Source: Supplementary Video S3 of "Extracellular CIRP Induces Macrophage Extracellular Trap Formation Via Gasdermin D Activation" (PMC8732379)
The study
CIRP is an RNA-binding protein that can act as a danger signal once outside cells. The authors add recombinant mouse CIRP (rmCIRP) to THP-1 cells, a human monocytic line differentiated into macrophage-like cells with PMA, and test whether the cells release DNA as extracellular traps, and by what pathway.

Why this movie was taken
It looks at the physical behaviour of DNA-stained material in a treated culture. It comes from the same data as the paper's still image of cells given 1 µg/ml rmCIRP for 6 h, then dyes for 1 h. Green is SYTOX Green, a DNA dye that does not cross intact membranes, so it marks DNA in leaky cells or outside cells; blue is Hoechst 33342, which stains nuclear DNA. Single merged confocal view, one frame every 3 s, clock 0 to 117 s. The microscope body was gently tapped during filming; the moments are not given. No scale bar in the frames.

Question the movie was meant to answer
How do the stained cells and any stained material outside them behave when the culture is gently shaken?

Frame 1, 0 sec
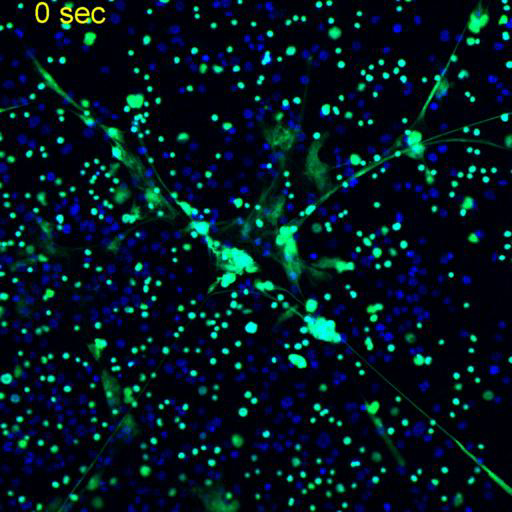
THP-1 macrophages normally keep their DNA packed in a nucleus behind an intact plasma membrane, so Hoechst can reach it but SYTOX Green cannot. Macrophages and neutrophils can also, as other work shows, decondense chromatin and expel it as sticky extracellular traps, which in the body can hold microbes but also damage tissue. Extracellular CIRP is known to act on immune cells through receptors such as TLR4.

After about 7 h, this culture is mixed. Many cells still exclude SYTOX and show only Hoechst-stained nuclei, while many others have compact, round SYTOX-positive nuclei, meaning their membranes leak. Leakiness alone indicates death or permeabilisation, not trap release. More telling is the SYTOX-stained DNA outside any cell outline: fine strands run past many cells, fan into faint veils and converge on bright clumps that probably hold dead cells and tangled chromatin. The long, nearly straight strand leaving one clump suggests DNA pulled taut between attachment points, perhaps by earlier fluid flow.

Tapping will move the medium and test the mechanics: anchored cells should stay put, whereas free DNA should sway, and tethered DNA should recoil. This frame cannot yet show which strands are anchored, or whether CIRP caused their release, since no untreated culture is shown.

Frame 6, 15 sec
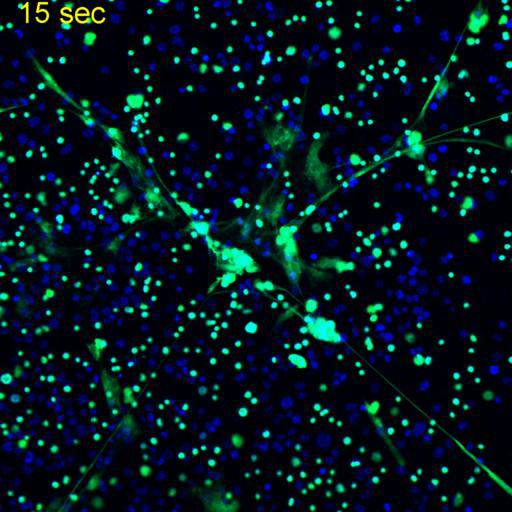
The extracellular DNA and the cells hold still over these 15 s: strands, veils and clumps keep their shapes and their positions relative to neighbouring nuclei, with no sway or recoil. Either the culture has not yet been tapped, or any tap was too weak to shift the medium noticeably, so this serves as a resting baseline for later movement.

The stillness still says something about the DNA. Even the faint veils do not drift, as loose material would in moving medium, so the network is probably held by attachments to clumps, cells or the dish, or the fluid is simply quiet. Rest alone cannot separate these, nor show whether the straight strands carry tension.

No Hoechst-only nucleus visibly gains SYTOX, and no new strand emerges. That fits DNA released earlier, during the hours of treatment or staining, though 15 s is too short to rule out slow, continuing release.

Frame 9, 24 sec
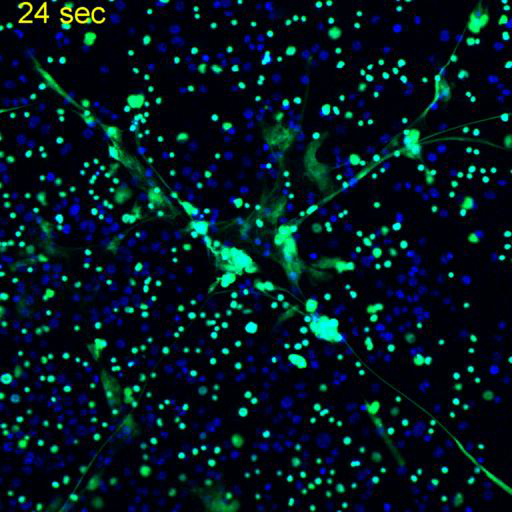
A first tap now reaches the culture, and the extracellular DNA network answers as a flexible, connected material. The attached nuclei reveal the tap: after holding still through 21 s, leaky and intact ones jolt together by less than a third of a nuclear diameter within one band of the scan, and lie in their usual places outside it. Because the confocal image builds up line by line, DNA scanned before the jolt looks calm, while DNA scanned after it shows successive moments of the response.

The DNA moves farther than the cells. The arm to the far clump kinks where material is attached, the junction clump at its base is displaced, and the faint veils shift slightly. The long strand, scanned last, carries a shallow ripple of nearly one nuclear diameter, and the SYTOX-positive clump at its inner end shifts toward it.

Nuclei that jolt only with the dish are probably in firmly attached cells, whereas strands and clumps are held more loosely and are carried by the stirred medium. One displaced frame cannot show recoil; a return to the resting lines would indicate tethering.

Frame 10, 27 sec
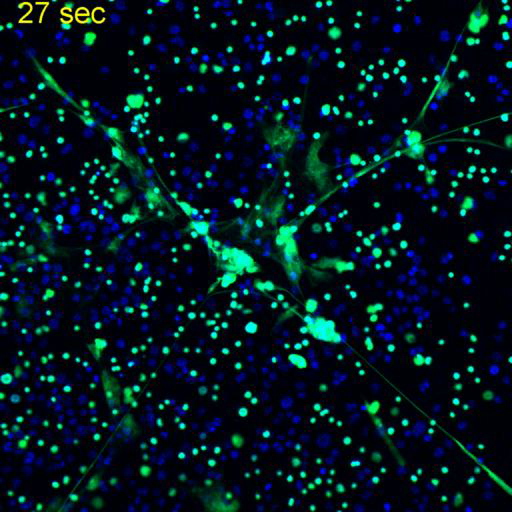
The DNA network springs back, as tethered, elastic material should. Within one 3 s interval the long strand loses its ripple and is straight again, the SYTOX-positive clump at its inner end shifts back toward the network's centre, and the arm to the far clump pulls nearly straight. The junction clump and the faint veils return too, so separate parts of the network recover together and to the same lines.

The strands probably hold tension between their attachments: stretched chromatin resists extension, and once the stirring fades it pulls loosely held clumps back. Medium flowing back could contribute, but drag alone would not readily restore straight lines in strands of different orientation. The clump and strand moved and recovered together, which does not show whether one drove the other.

No major strand breaks or washes away, and the nuclei show no new jolt, so this is recovery rather than another tap. Its true speed is hidden between frames, and one cycle cannot show whether it repeats.

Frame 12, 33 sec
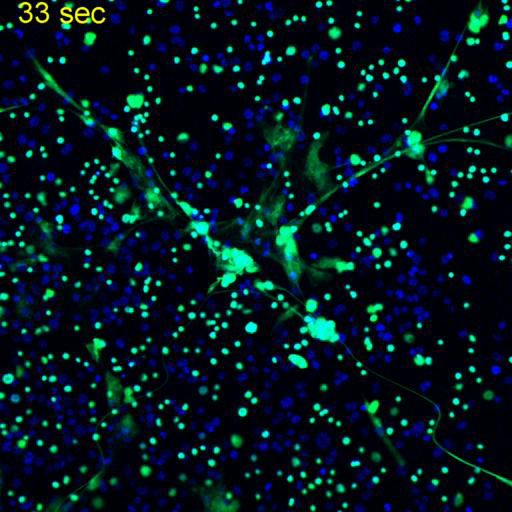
A second, stronger tap shakes the culture and the extracellular DNA strands swing far from their lines. After holding taut through 30 s, the long strand bends into an S that reaches about three nuclear diameters to either side, and the thin strand on the opposite side of the network becomes wavy to nearly the same extent. Attached nuclei in the same part of the scan jolt too, but by no more than about a third of a nuclear diameter, so the free DNA moves roughly ten times as far as the cells.

The central veils, the arm to the far clump and most of the clump at the long strand's inner end look calm because they were scanned before the tap arrived; they cannot be called resistant. The S may also be partly a record in time: if a strand swings one way and back while the scan passes down it, the image shows a wave.

Sideways drag from moving medium is the likely cause, with the thin strands being stretched or drawing in slack from their attachments. Both strands remain traceable with no obvious break. Whether they recoil is still unknown.

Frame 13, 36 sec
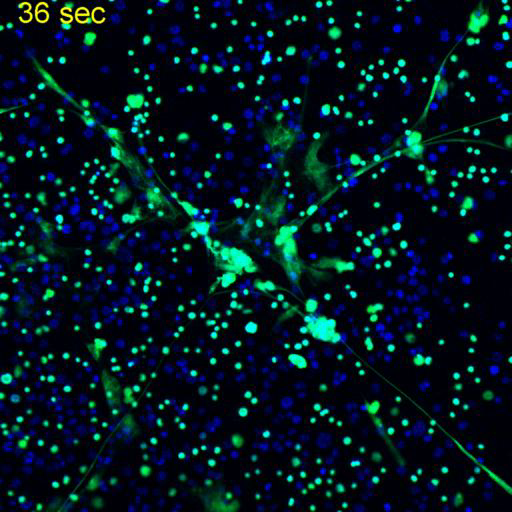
The DNA network recoils again, so the elastic return repeats. Within 3 s the long strand loses its deep S and runs straight from its SYTOX-positive clump, and the thin strand on the opposite side straightens too. Both recover roughly their earlier paths with no obvious break or lasting slack, as expected if stretched chromatin stays anchored and pulls itself taut once the force fades.

The rest of the network now shows its share of the same disturbance. The arm to the far clump bows by up to most of a nuclear diameter, chiefly beyond its attached material, while the clumps at its ends barely move; the faint veils and the core are also slightly displaced. These parts had been scanned before the last tap struck, so this is their first image after it.

The attached nuclei do not jolt, which argues against a further tap. The network is probably still swaying as the medium rocks and comes to rest, seconds after the cells themselves have stopped moving. That difference separates anchored cells from flexible DNA hung between attachments.

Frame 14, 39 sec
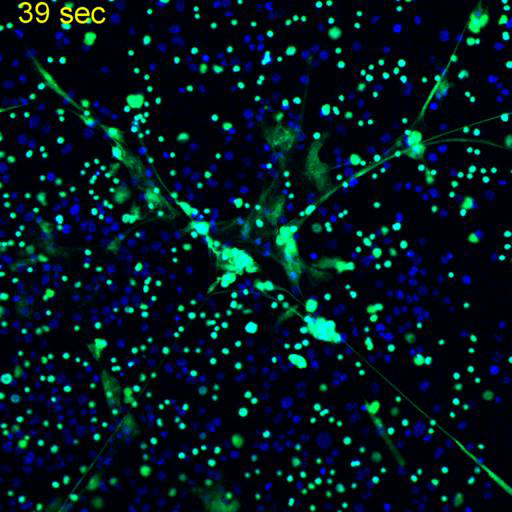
The DNA network settles back to rest as the last sway fades. The arm to the far clump, bowed at 36 s, now runs nearly straight, and the slightly displaced veils and core clumps are back in place, while the long strand and the thin strand on the opposite side stay straight. All three long strands have now bent and recovered, so elastic return is a general property of this network rather than a quirk of one strand.

This arm is informative because the clumps at its ends barely move. A bent path between fixed ends is longer than a straight one, so fluid drag probably stretched the DNA, which then shortened as the flow faded. Slack drawn from neighbouring strands, or movement out of the focal plane, could also contribute.

The attached material stays beside the arm, suggesting that it is stuck or entangled. The nuclei hold position without a jolt, so no new tap is evident.

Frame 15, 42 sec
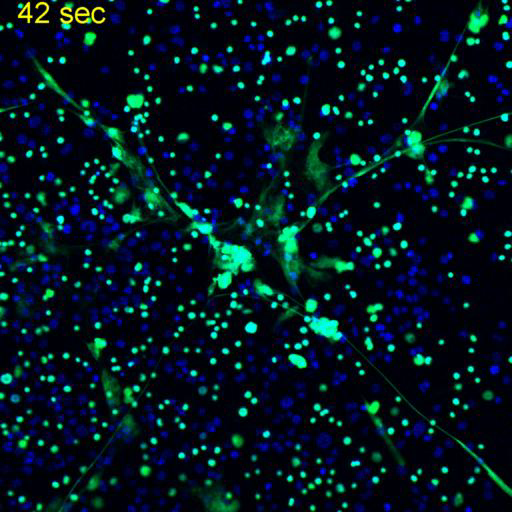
A third tap strikes while the scan crosses the core of the DNA network and swings its clumps back and forth. The upper part of the largest SYTOX-positive clump is displaced to one side by most of a nuclear diameter, while its lower lobe, scanned a moment later, is displaced to the other. The elongated clump beside it shows the same reversal on nearly the same scan lines. Two separate clumps changing direction together point to the whole core swinging with the medium and reversing within a fraction of a second, rather than to one clump being pulled apart; some real softness could add to it.

The small clump between the core and the long strand also tilts and stretches, which may likewise mix rotation with scan timing. The long strand, scanned later, ripples by nearly one nuclear diameter. The arm to the far clump was scanned before the tap, so its straight line says nothing about its response.

Nuclei beside the clumps jolt only slightly, leaky ones included, so those cells are attached independently of the network.

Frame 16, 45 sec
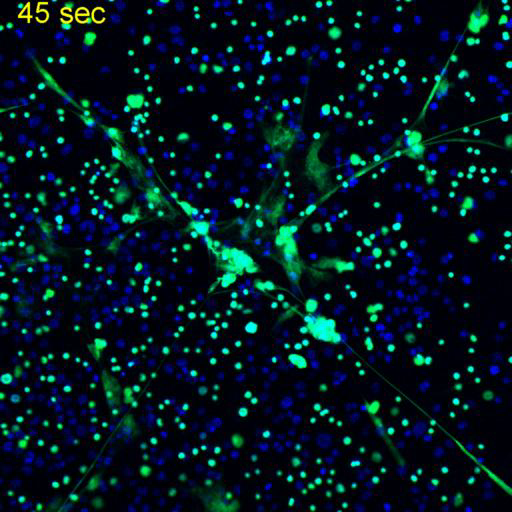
The core of the DNA network recoils, so the clumps return along with the strands holding them. Within 3 s the lower lobe of the largest SYTOX-positive clump and the elongated clump beside it are back in their resting places, and the small clump between the core and the long strand loses its tilt. The long strand has lost its ripple and is straight again.

Probably the strands between clumps act as springs, pulling each displaced mass back once the push fades; returning medium could help. Tension is uneven, though: a fine link from the small clump, drawn nearly straight at 42 s, again arches as it did before any tap, while its neighbour runs straighter. Some links are therefore probably slack at rest and tighten only when a clump swings. Such redundant links would let the network deform without coming apart, and no major link visibly breaks.

The surrounding nuclei hold position with no jolt, so no new tap is evident.

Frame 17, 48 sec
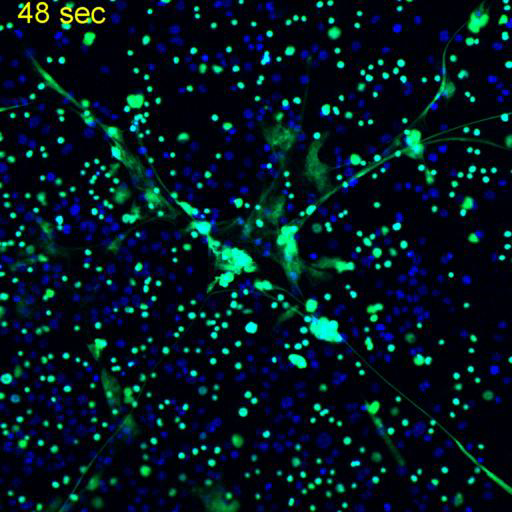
A fourth tap shakes the culture just as this scan begins, and the DNA network responds widely, though unequally. Attached nuclei jolt slightly in the first lines. The arm to the far clump is bent into an S: its inner half, with the attached material, swings about one nuclear diameter to one side, and its outer half swings one and a half diameters to the other. A compact leaky nucleus that lay along the arm at rest stays put as the strand swings off it, so that cell was merely overlain, not bound.

The attached material follows its strand, as entangled cargo would. The core moves as well: the lower lobe of the largest clump and the SYTOX-positive clump at the long strand's inner end are displaced by up to about half a nuclear diameter. The long strand, scanned last, is nearly straight.

The decline along the scan probably reflects motion fading after the tap as much as any difference in stiffness. The two clumps at the arm's ends barely shift, so the DNA between them has probably stretched or drawn in slack.

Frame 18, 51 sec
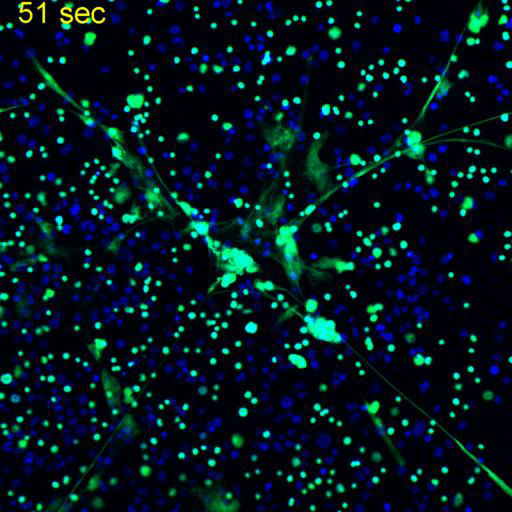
The DNA network springs back, completing another bend-and-recover cycle. The arm to the far clump, bent into an S at 48 s, now runs almost straight between its two SYTOX-positive clumps, and the material attached partway along has moved back with it. Three returns of this arm without an obvious break or lasting slack suggest that the DNA is deforming elastically, although the shape of the bend has differed each time, and that the attached material is entangled or stuck firmly enough to survive repeated loading.

The clumps at the arm's ends barely move, so the recovery probably comes from DNA shortening or taking up slack within the arm, though returning medium may have helped. In the core, the displaced lobe of the largest clump and the clump at the long strand's inner end are back in place, so the whole network, not only this arm, has recovered.

The scattered nuclei hold position, and no Hoechst-only nucleus clearly gains SYTOX, so the shaking has not visibly made more cells leaky.

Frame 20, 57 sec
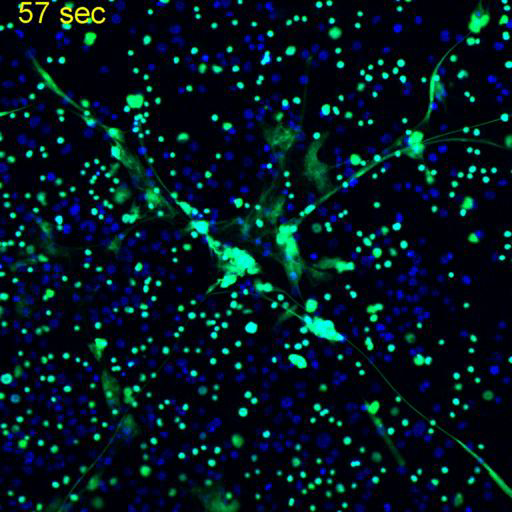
A fifth tap disturbs the DNA network after a brief rest, and its arms and core deform in the same frame. Only very small shifts remain through 54 s. By 57 s the attached nuclei jolt slightly near the start of the scan, the arm to the far clump bends deeply, and the long strand carries a ripple of nearly one nuclear diameter. Together they point to medium moving across the whole culture, rather than to a local weakness in one arm.

The arm's inner end swings about one nuclear diameter to one side while its middle swings farther to the other, unlike the bends at 24 and 48 s. Its attached material hardly follows this time and looks spread beside the strand, so it is probably held by a loose tangle. The arm's end clumps stay nearly in place.

The lower tip of the clump at the long strand's inner end and the small clump near the core are displaced, and the largest clump shifts slightly, as tethered aggregates in moving medium should. Line-by-line timing may exaggerate their changes of outline. The arm remains continuous; recovery is not yet visible.

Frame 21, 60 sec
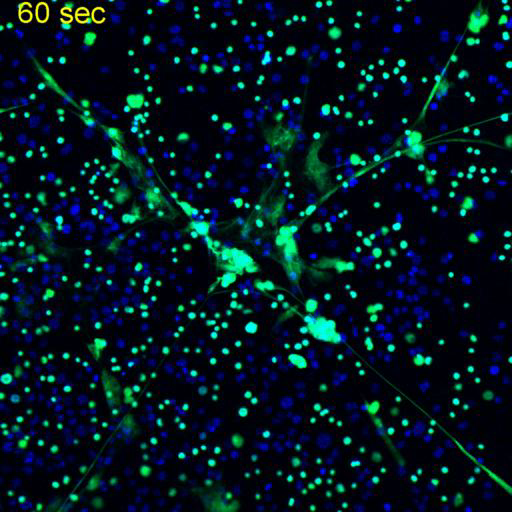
The arms and core of the DNA network recoil together within 3 s, completing the cycle that began at 57 s. The arm to the far clump, deeply bent before, runs almost straight with its attached material beside it, and the long strand has lost its ripple. The SYTOX-positive clump at the long strand's inner end regains its broader outline, and the small clump near the core turns back, so soft aggregates and strands recover together.

The largest clump also returns: its lower lobe lies as far from the main mass as it did before any tap, so even this heavy, loose aggregate keeps its arrangement. The strands have now been loaded repeatedly without visible lasting slack, so their attachments have probably not slipped much and the chromatin has stretched mainly within its elastic range. Returning medium may have helped.

The scattered nuclei, leaky or intact, hold position with no new jolt.

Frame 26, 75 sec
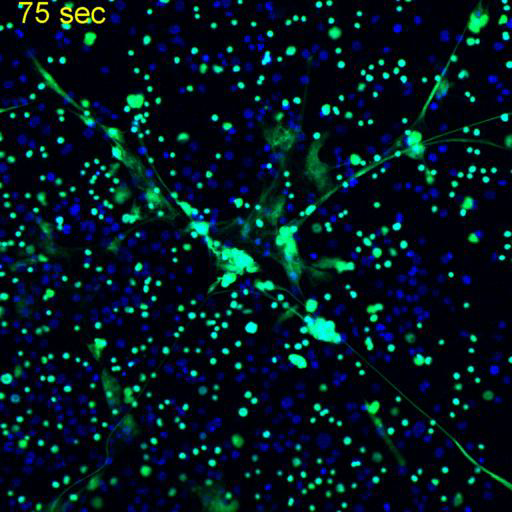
The DNA network comes close to rest for about 12 s, with only very slight shifts in its core, and is then shaken by a sixth tap. By 75 s the thin strand across the network from the arm to the far clump swings up to about two nuclear diameters from its line in a deep wave, and the outer part of the long strand curves gently. Attached nuclei in these last lines of the scan jolt slightly, which marks the tap. Both strands remain continuous, so the DNA is still flexible and anchored after repeated loading, with recovery yet to be seen.

The far arm, core and central veils look unmoved only because the scan had already passed them when the tap came; their response cannot be judged here. The wave in the thin strand may again be partly a swing recorded over time as the scan moved along it.

Through the preceding rest, the largest clump keeps its lower lobe at the usual distance, so repeated shaking has not visibly rearranged this aggregate. The scattered nuclei stay attached.

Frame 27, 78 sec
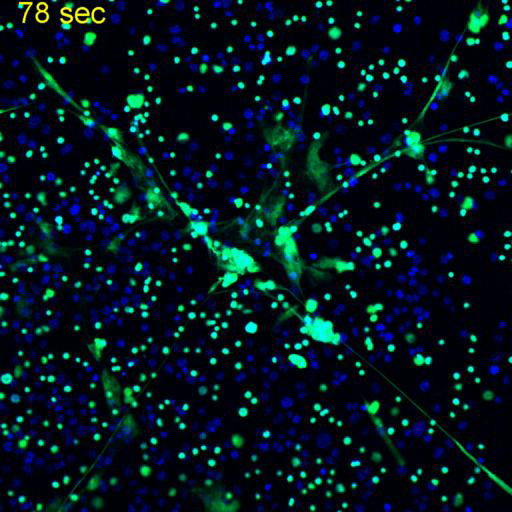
The thin strand across the network recoils from its deep wave, so even one of the finest DNA links survives a large bend. Within 3 s it regains an almost straight path past the faint SYTOX-stained veil beside it, and the outer part of the long strand loses its curve. The thin strand made the same return between 33 and 36 s. Its continuity and lack of lasting slack suggest that both its ends remain anchored and that its chromatin is held under light tension, though returning medium may have helped to straighten it.

The rest of the network, scanned before the tap at 75 s, now shows its share of that disturbance. The arm to the far clump bows slightly where material is attached, the attached material shifts with it, and the core clumps are displaced by up to about half a nuclear diameter. The nuclei do not jolt, so this is probably sway left from the same tap rather than a new one. The hanging DNA and its clumps therefore keep moving for a second or more after the attached cells have stopped. The scattered nuclei stay attached.

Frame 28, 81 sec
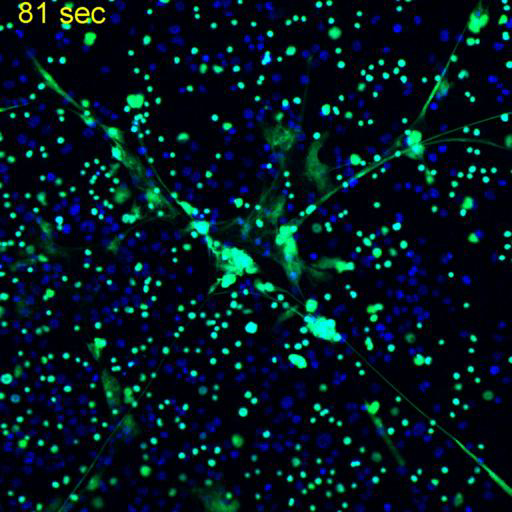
The core of the DNA network still sways weakly while the outer arms are nearly at rest, probably as motion left by the last tap dies away. The fine link from the small clump, arched at 78 s, is drawn nearly straight. The small clump tilts toward that line, and the SYTOX-positive clump at the long strand's inner end is displaced slightly. Clump rotation and link tightening together suggest that the DNA links carry force between aggregates, though weak flow or a slight tilt through focus could do the same.

The aggregates now take longer to settle than the strands: the thin strand and the long strand were already straight at 78 s and remain so, and the arm to the far clump has almost lost its slight bow. Heavier, loosely hung clumps could keep swinging for longer, or the medium may still be moving around the core.

The nuclei show no jolt, so no new tap is evident.

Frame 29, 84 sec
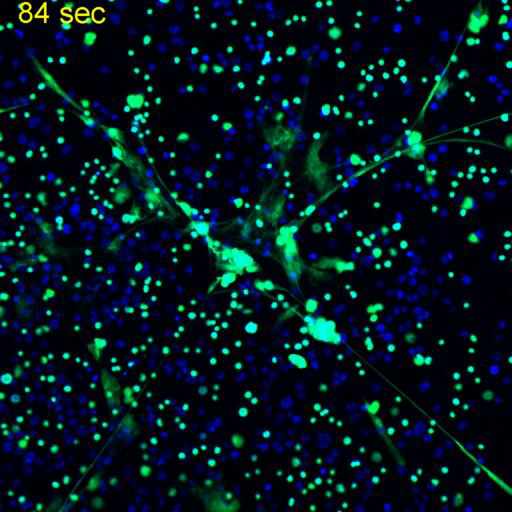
The core of the DNA network eases back while its outer arms stay at rest, so the tightening at 81 s was brief. The fine link leaving the small SYTOX-positive clump, nearly straight at 81 s, arches again. The small clump turns back with it, and the clump at the long strand's inner end returns close to its resting place.

The arch is probably this link's resting state: it was arched before the first tap and has returned to that form after each disturbance, tightening only when a clump rotates or moves. A parallel strand beside it stays straighter and probably carries more of the load, so tension is shared unevenly between these links. Weak residual flow, or a slight tilt through focus, could also explain so small a change.

The lower lobe of the largest clump lies at its usual distance from the main mass, and the scattered nuclei hold position.

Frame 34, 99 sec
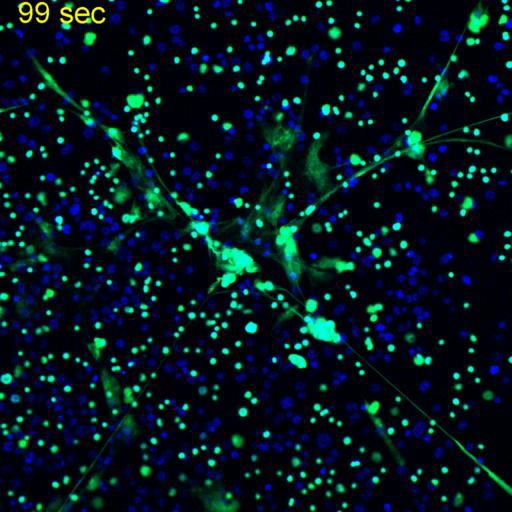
The DNA network is quiet for these 15 s. Its strands and veils hold their lines, and only very slight shifts linger in the core clumps until about 93 s. The nuclei show no jolt, so no tap strong enough to stir the network seems to have come. This supports the view that the earlier bending was driven by moving medium rather than by cells pulling on the DNA, although slow pulling could go unseen over so short a time.

The fine link beside the small clump stays arched throughout, which strengthens the idea that slack is its resting state, while the long strand and the arm to the far clump stay nearly straight. Uneven tension is therefore probably built into how the strands are anchored. No strand visibly sags or creeps, so the repeated loading has left no ongoing relaxation that can be seen here.

No Hoechst-only nucleus clearly gains SYTOX and no new strand appears, again consistent with DNA released before filming.

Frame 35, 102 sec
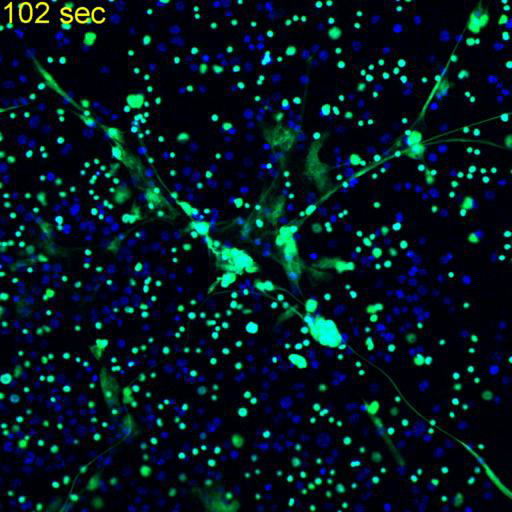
A seventh tap disturbs the DNA network, and it yields as readily as before the rest. Within 3 s the long strand bends from straight into an S of about one nuclear diameter to either side, and the thin strand on the opposite side swings more than two diameters from its line beside the faint veil. Attached nuclei in these lines jolt slightly. The SYTOX-positive clump at the long strand's inner end is pushed outward along its lower part, the part scanned just after the tap came, which would give the strand some slack. Drag must add to this, since the thin strand deforms as well.

The arm to the far clump, core and central veils look still only because they were scanned before the tap, so their calm is not proof of stiffness. The same two strands were caught this way at 33 s.

Both strands stay continuous: the thin strand's faint inner stretch is swung sideways but can still be followed. The scattered nuclei stay put apart from the brief jolt, as attached cells should.

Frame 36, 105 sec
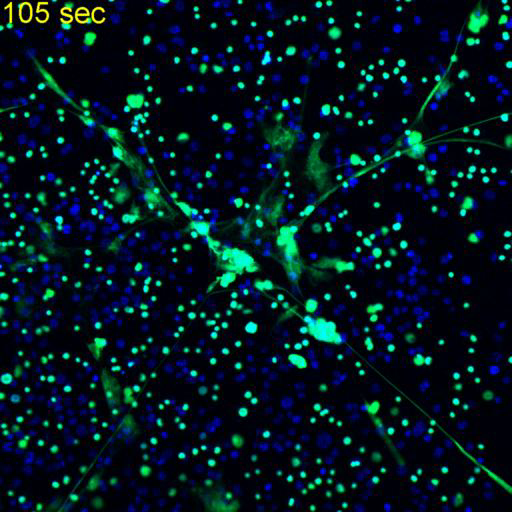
The DNA network recoils once more, and this return shows where one of its finest links is anchored. Within 3 s the thin strand loses its wave, and its faint inner stretch, swung sideways at 102 s, is again a straight line running to the tail of the largest clump's lower lobe. That suggests that this lobe bears the strand's tension.

The long strand also runs straight again, and the SYTOX-positive clump at its inner end, rounded and swollen before, is drawn to a point where the strand leaves it. A soft aggregate pulled by a tightening strand would take that shape, although rotation could contribute.

The arm to the far clump, scanned before the tap at 102 s, is now slightly wavy, and the core clumps and veils are slightly displaced. The nuclei do not jolt, so this is probably the same tap's sway fading, not a new one, as at 36 and 78 s after earlier taps. The scattered nuclei remain in place.

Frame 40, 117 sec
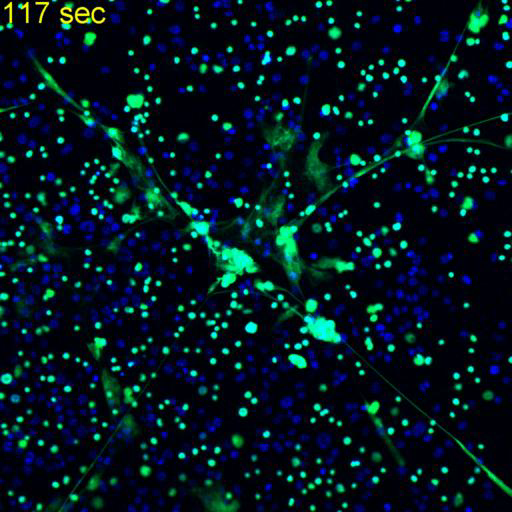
The DNA network finishes settling and ends the recording at rest, with its main connections intact. The arm to the far clump loses its slight waviness by 108 s, and the core clumps, still a little displaced then, are back in place by 111 s, so the motion at 105 s was the tail of the last disturbance. The small link between clumps keeps its resting arch.

Across the movie, the strands bend within one 3 s frame interval and mostly return within about another, while the clumps sometimes take a few seconds longer. Scattered nuclei, leaky or intact, jolt by a fraction of their diameter at each tap and otherwise stay put. That separates anchored cells from flexible, tethered extracellular DNA, probably decondensed chromatin entangled with dead cells. In the body, such a sticky, elastic mesh could hold microbes or debris against flow, though this movie does not test trapping.

No Hoechst-only nucleus clearly gains SYTOX, so the movie shows the mechanics of DNA already released, not how cells released it or whether CIRP caused it.

